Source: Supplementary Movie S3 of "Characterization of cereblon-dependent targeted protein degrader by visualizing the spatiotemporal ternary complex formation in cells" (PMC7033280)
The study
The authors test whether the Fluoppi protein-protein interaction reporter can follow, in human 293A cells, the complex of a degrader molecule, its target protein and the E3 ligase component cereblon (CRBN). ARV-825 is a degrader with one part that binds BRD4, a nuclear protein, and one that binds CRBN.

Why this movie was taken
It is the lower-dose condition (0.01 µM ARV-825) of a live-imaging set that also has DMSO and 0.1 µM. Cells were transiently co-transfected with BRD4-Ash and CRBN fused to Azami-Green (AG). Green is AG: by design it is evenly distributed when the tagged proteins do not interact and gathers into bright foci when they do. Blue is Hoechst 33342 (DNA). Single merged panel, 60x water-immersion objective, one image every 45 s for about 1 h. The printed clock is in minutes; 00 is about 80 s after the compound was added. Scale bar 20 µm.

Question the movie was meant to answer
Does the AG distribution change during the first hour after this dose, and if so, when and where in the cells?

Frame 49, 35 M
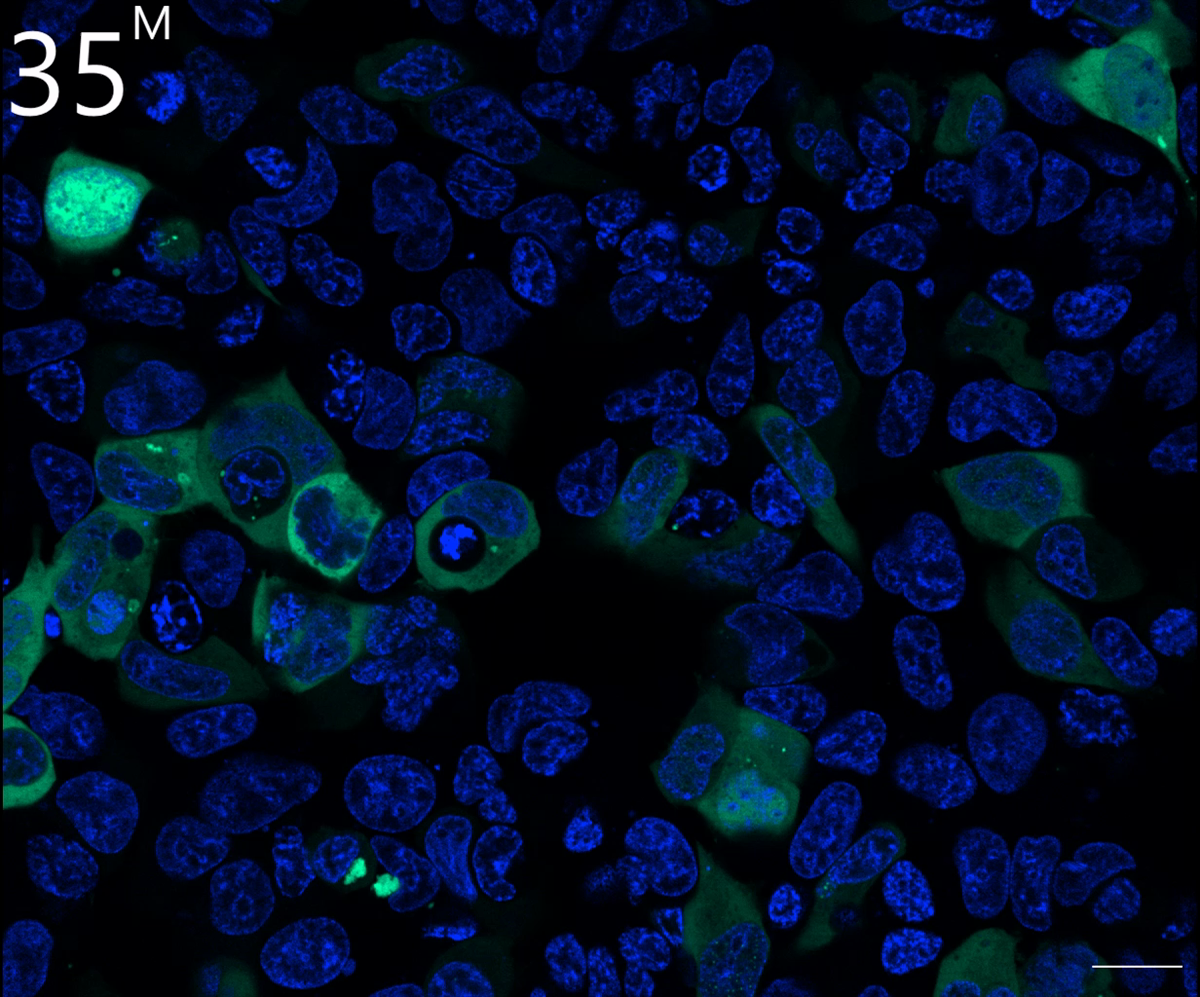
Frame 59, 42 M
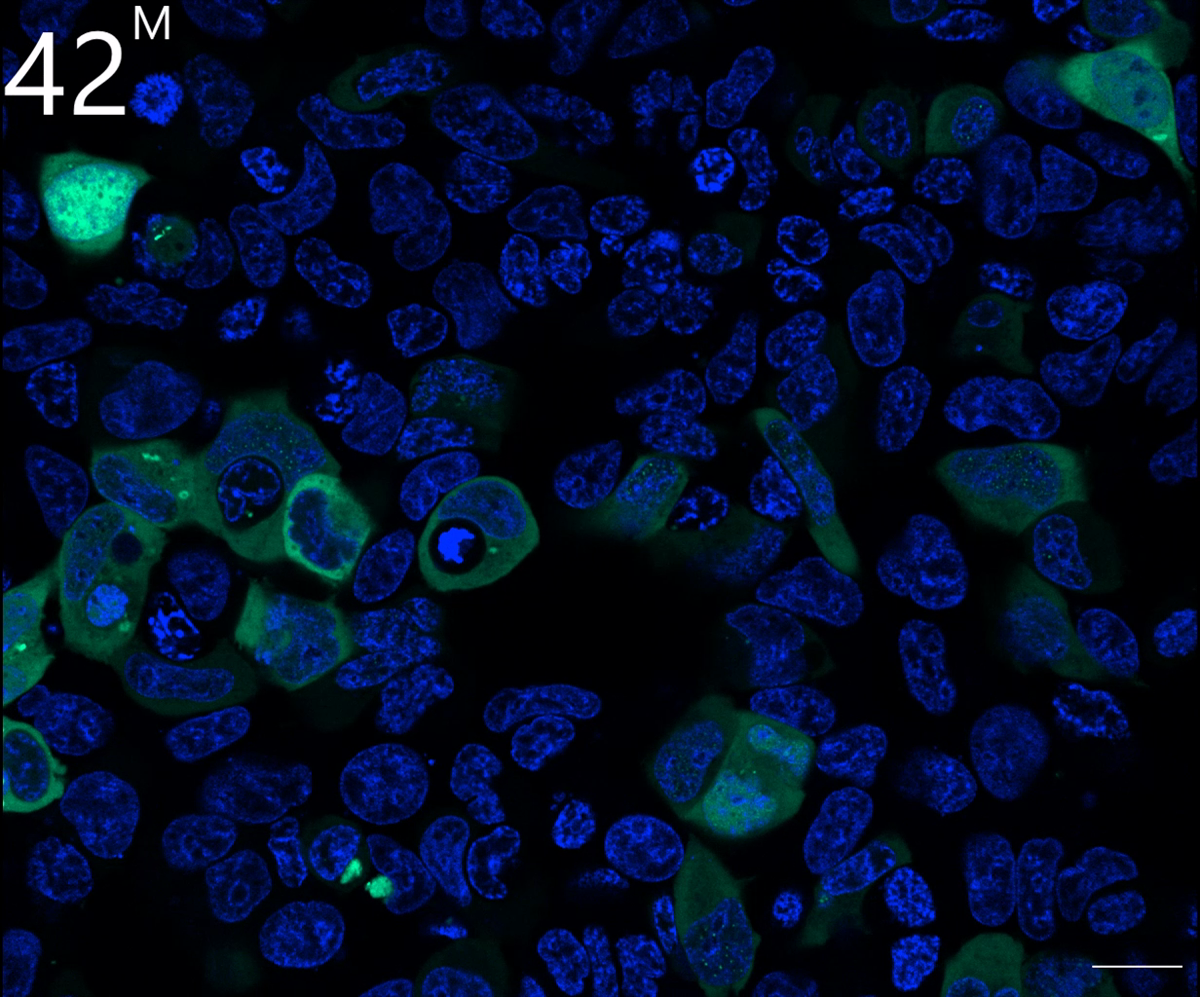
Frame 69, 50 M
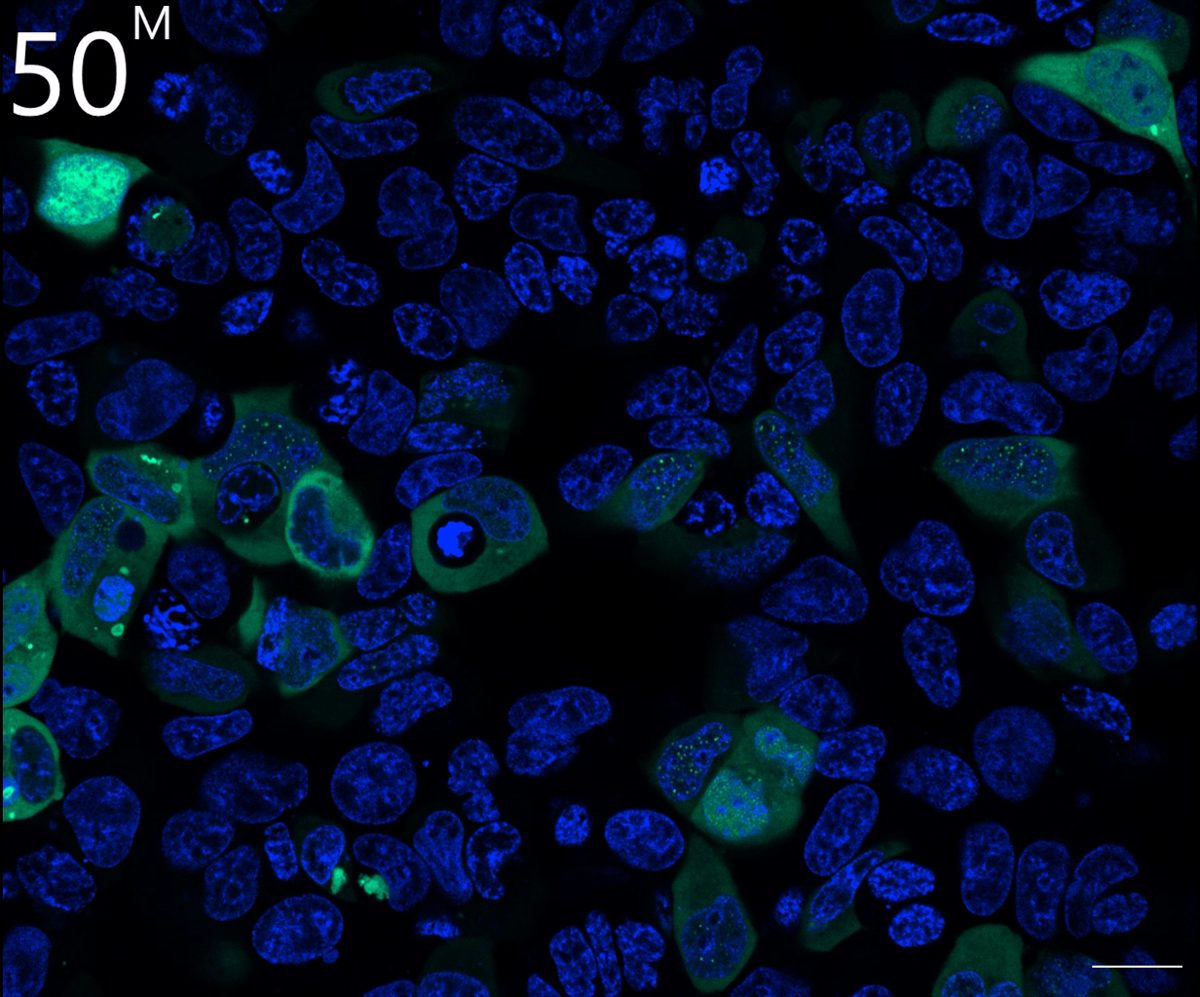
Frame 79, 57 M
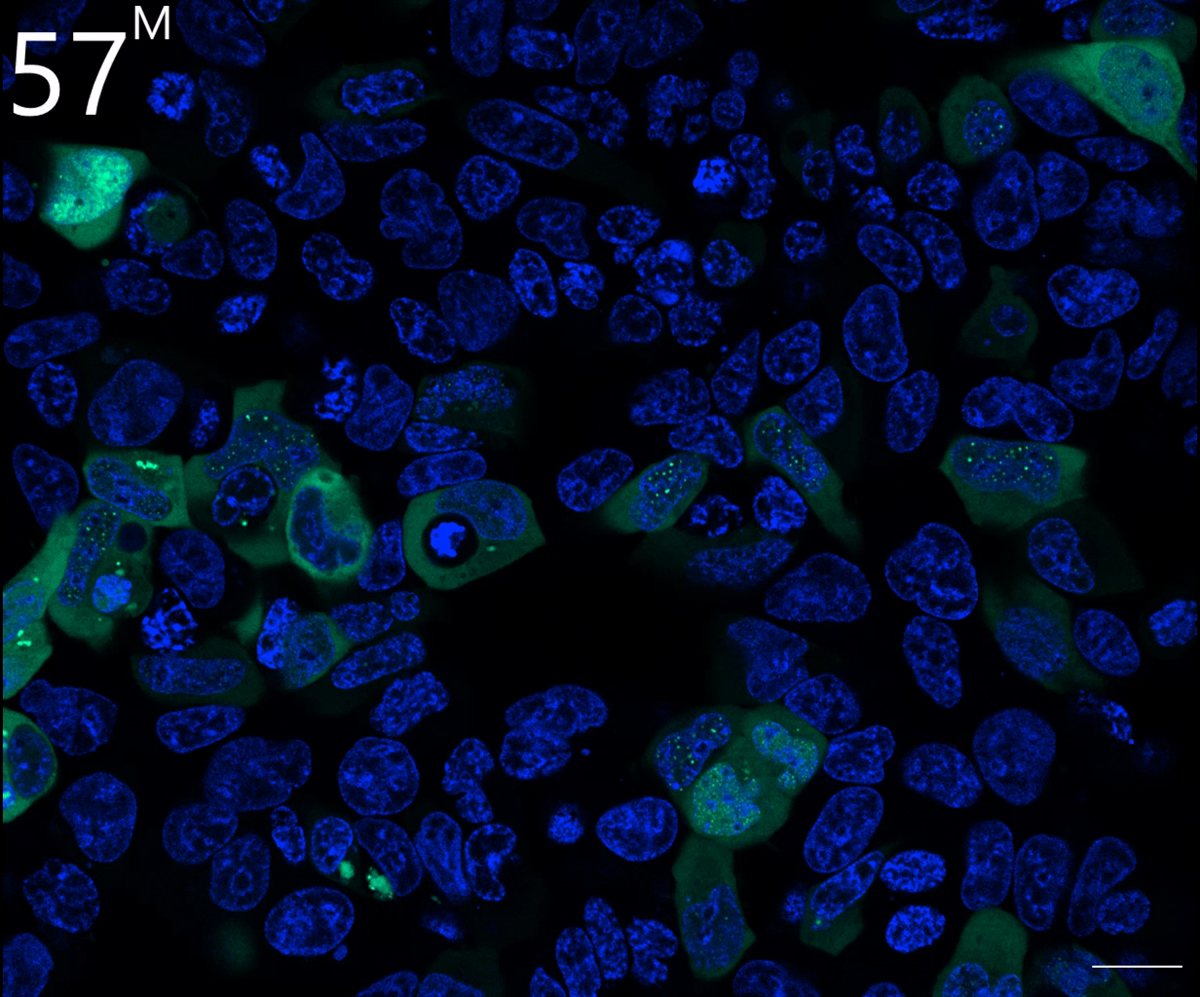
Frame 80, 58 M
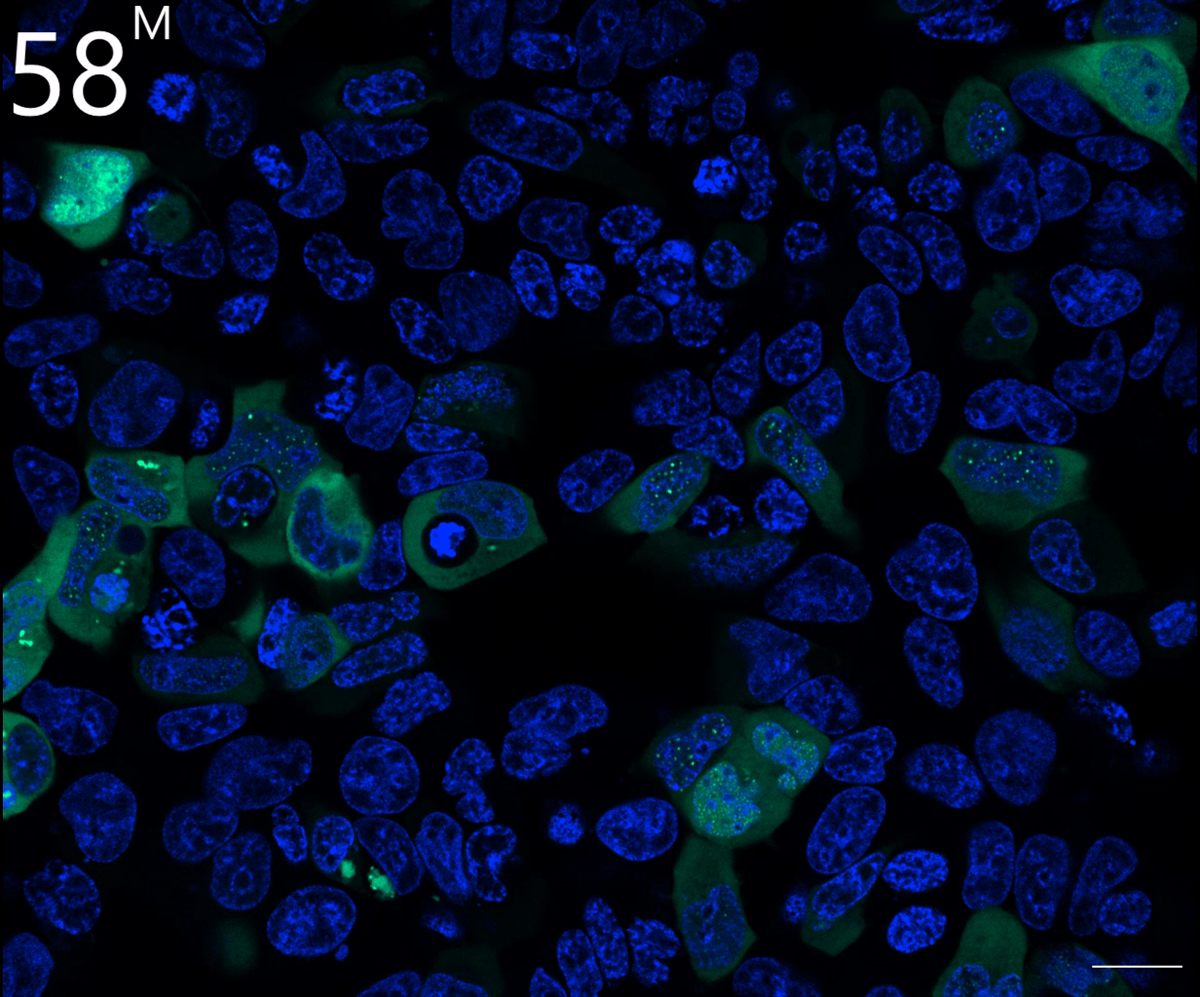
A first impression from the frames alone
Response order looks partly inverse to reporter load, as if the reporter proteins act as a drug sink. Seen: the first nuclear foci (about 30-33 M) form in a cell with dim AG, middling expressers follow at 35-42 M, and the bright-rimmed cell forms none that are clear. Earlier notes proposed unequal BRD4-Ash. An alternative is ligand depletion. At 10 nM, a cell volume of about 2 pL (assumed) holds only about 12,000 drug molecules, while overexpressed CRBN-AG plus BRD4-Ash could exceed that many times. Each cell would then have to collect drug from the medium, so high expressers would fill slowly. With excess sites of both kinds, many drug molecules would also bridge isolated pairs without making a crosslinked network. This would explain both the long lag and the cell-to-cell order without invoking slow membrane crossing. Few cells, one field and no BRD4 readout make it a hypothesis.

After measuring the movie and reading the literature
Foci timing does not follow reporter brightness overall
At the low degrader dose the two earliest cells to form nuclear dots were fairly dim and the four brightest hand-tracked cells never clearly responded, but across all cells brightness did not predict timing, so the idea that the reporter proteins soak up the drug is neither shown nor tested.

Cells making BRD4-Ash and CRBN-AG received 10 nM ARV-825; bright nuclear foci mark the joined complex. The first reader proposed that dim cells respond first and bright cells last because the reporter proteins soak up scarce drug.

The test that matters came out against a general order. In hand-tracked cells, onset is unrelated to AG among 15 responders (rho 0.03) and among all 27 usable cells (rho -0.13). In an unselected automatic set, 25 of 72 AG-positive nuclei respond, with rho 0.19, p=0.37. At 0.1 µM the relation is absent or reversed. The sink's other key test, a BRD4-Ash measurement, cannot be made here.

What survives is narrow. Foci are real: the same rule fires in 2 of 26 DMSO nuclei. The two earliest hand-tracked cells, at about 17 and 20 min, are fairly dim, and none of the four brightest meets the onset rule. The reader missed those two and named a cell that is later and middling. Six cells over a two-fold AG range start together at frames 43-47, while two very dim cells start at 49-52 and several dim ones never do. Only a set that leaves out dim non-responders gives rho 0.52.

In four of six responding cells below AG 30 the foci fade by half before the end, against one of ten brighter responders. Late starters had less time to fade, and the automatic rule found one such cell in 25. In the two clearest cells the Hoechst image is steady, so focus loss is unlikely. Degradation is the likelier cause: the paper's Fig. 2 shows that proteasome block raises foci by 30 min and that higher dose sustains them, and Fig. 1b shows little hook at 30 min until the top dose.

The sink argument also needs correction. By my estimate, medium diffusion is far too fast to limit supply, and the well holds some 10^7 drug molecules per plated cell (volumes), so a sink works only together with slow membrane entry. Unequal uptake of two plasmids explains the scatter as well, but is equally unmeasured.

The paper plots only averages. Nearest related work already links overexpression to a higher drug need in such reporters. This is one field per dose: a weak pattern at the extremes, no overall order, cause untested.

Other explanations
(1) Reporter as drug sink: about 15% as a main cause. For: 2 of 2 earliest cells fairly dim, 0 of 4 brightest respond, no positive order at ten-fold dose. Against: no order across all cells, dim late cells, automatic null. The tests it needs (BRD4-Ash stain, many cells, altered medium volume or expression) cannot be run from these files. The reader's 12,000 molecules per 2 pL is right, but dismissing membrane entry is not: by my estimate diffusion in medium could deliver about 2x10^5 molecules/s to a 10 µm-radius cell at 10 nM (D assumed), and the 40 µL well holds about 2.4x10^11 molecules, some 10^7 per plated cell. A sink delays foci by tens of minutes only if membrane entry is slow.
(2) Slow entry alone: explains lag and dose, not cell differences (10%).
(3) Detection and selection: small minority at the extremes read as a trend (5% as sole cause, but it inflates the 0.52).
(4) Hook effect for early loss in dim cells: disfavoured, since ARV-825 foci stay near plateau through the micromolar range at 30 min, dipping only at the top dose (Fig. 1b), and 1 µM sustains foci best; population data, so not excluded per cell.
(5) Focus loss or Hoechst bleed: rejected for U and aa.

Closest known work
Nearest opened: PMC7450057 (keyword passages): says ternary complex depends on absolute cellular levels of target, CRBN and PROTAC, and that droplet imaging needed far more drug than degradation, 'potentially due to the high overexpression of the target proteins'. Same titration idea, population level; no single-cell timing. PMC5390312 (keyword passages): Fluoppi origin; puncta within minutes of drug, reversible; no onset-expression relation in the passages seen. PMC7033280 (source, opened): averages only. PMC10344917 and PMC5320532: titles and abstract openings only. Left as new: only the per-cell timing at 10 nM, which shows no overall order, and a few early transient dim cells.

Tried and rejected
First mask-based count missed visible foci in U, dropped. Parallel flow crashed, rerun. Tracks O, P, Z, V dropped; D keyed by hand; Y2 (off nucleus) and bb (AG sample on an aggregate) removed, which lowered 0.58 to 0.52. Field-level spot density rises in mid-brightness DMSO too (13 to 45 per 10,000 px), so it is not used. Automatic segmentation assigns AG from a ring that can include neighbours, splits some nuclei, and misses U and aa. Literature searches beyond the papers named gave no single-cell inverse onset for a degrader reporter.

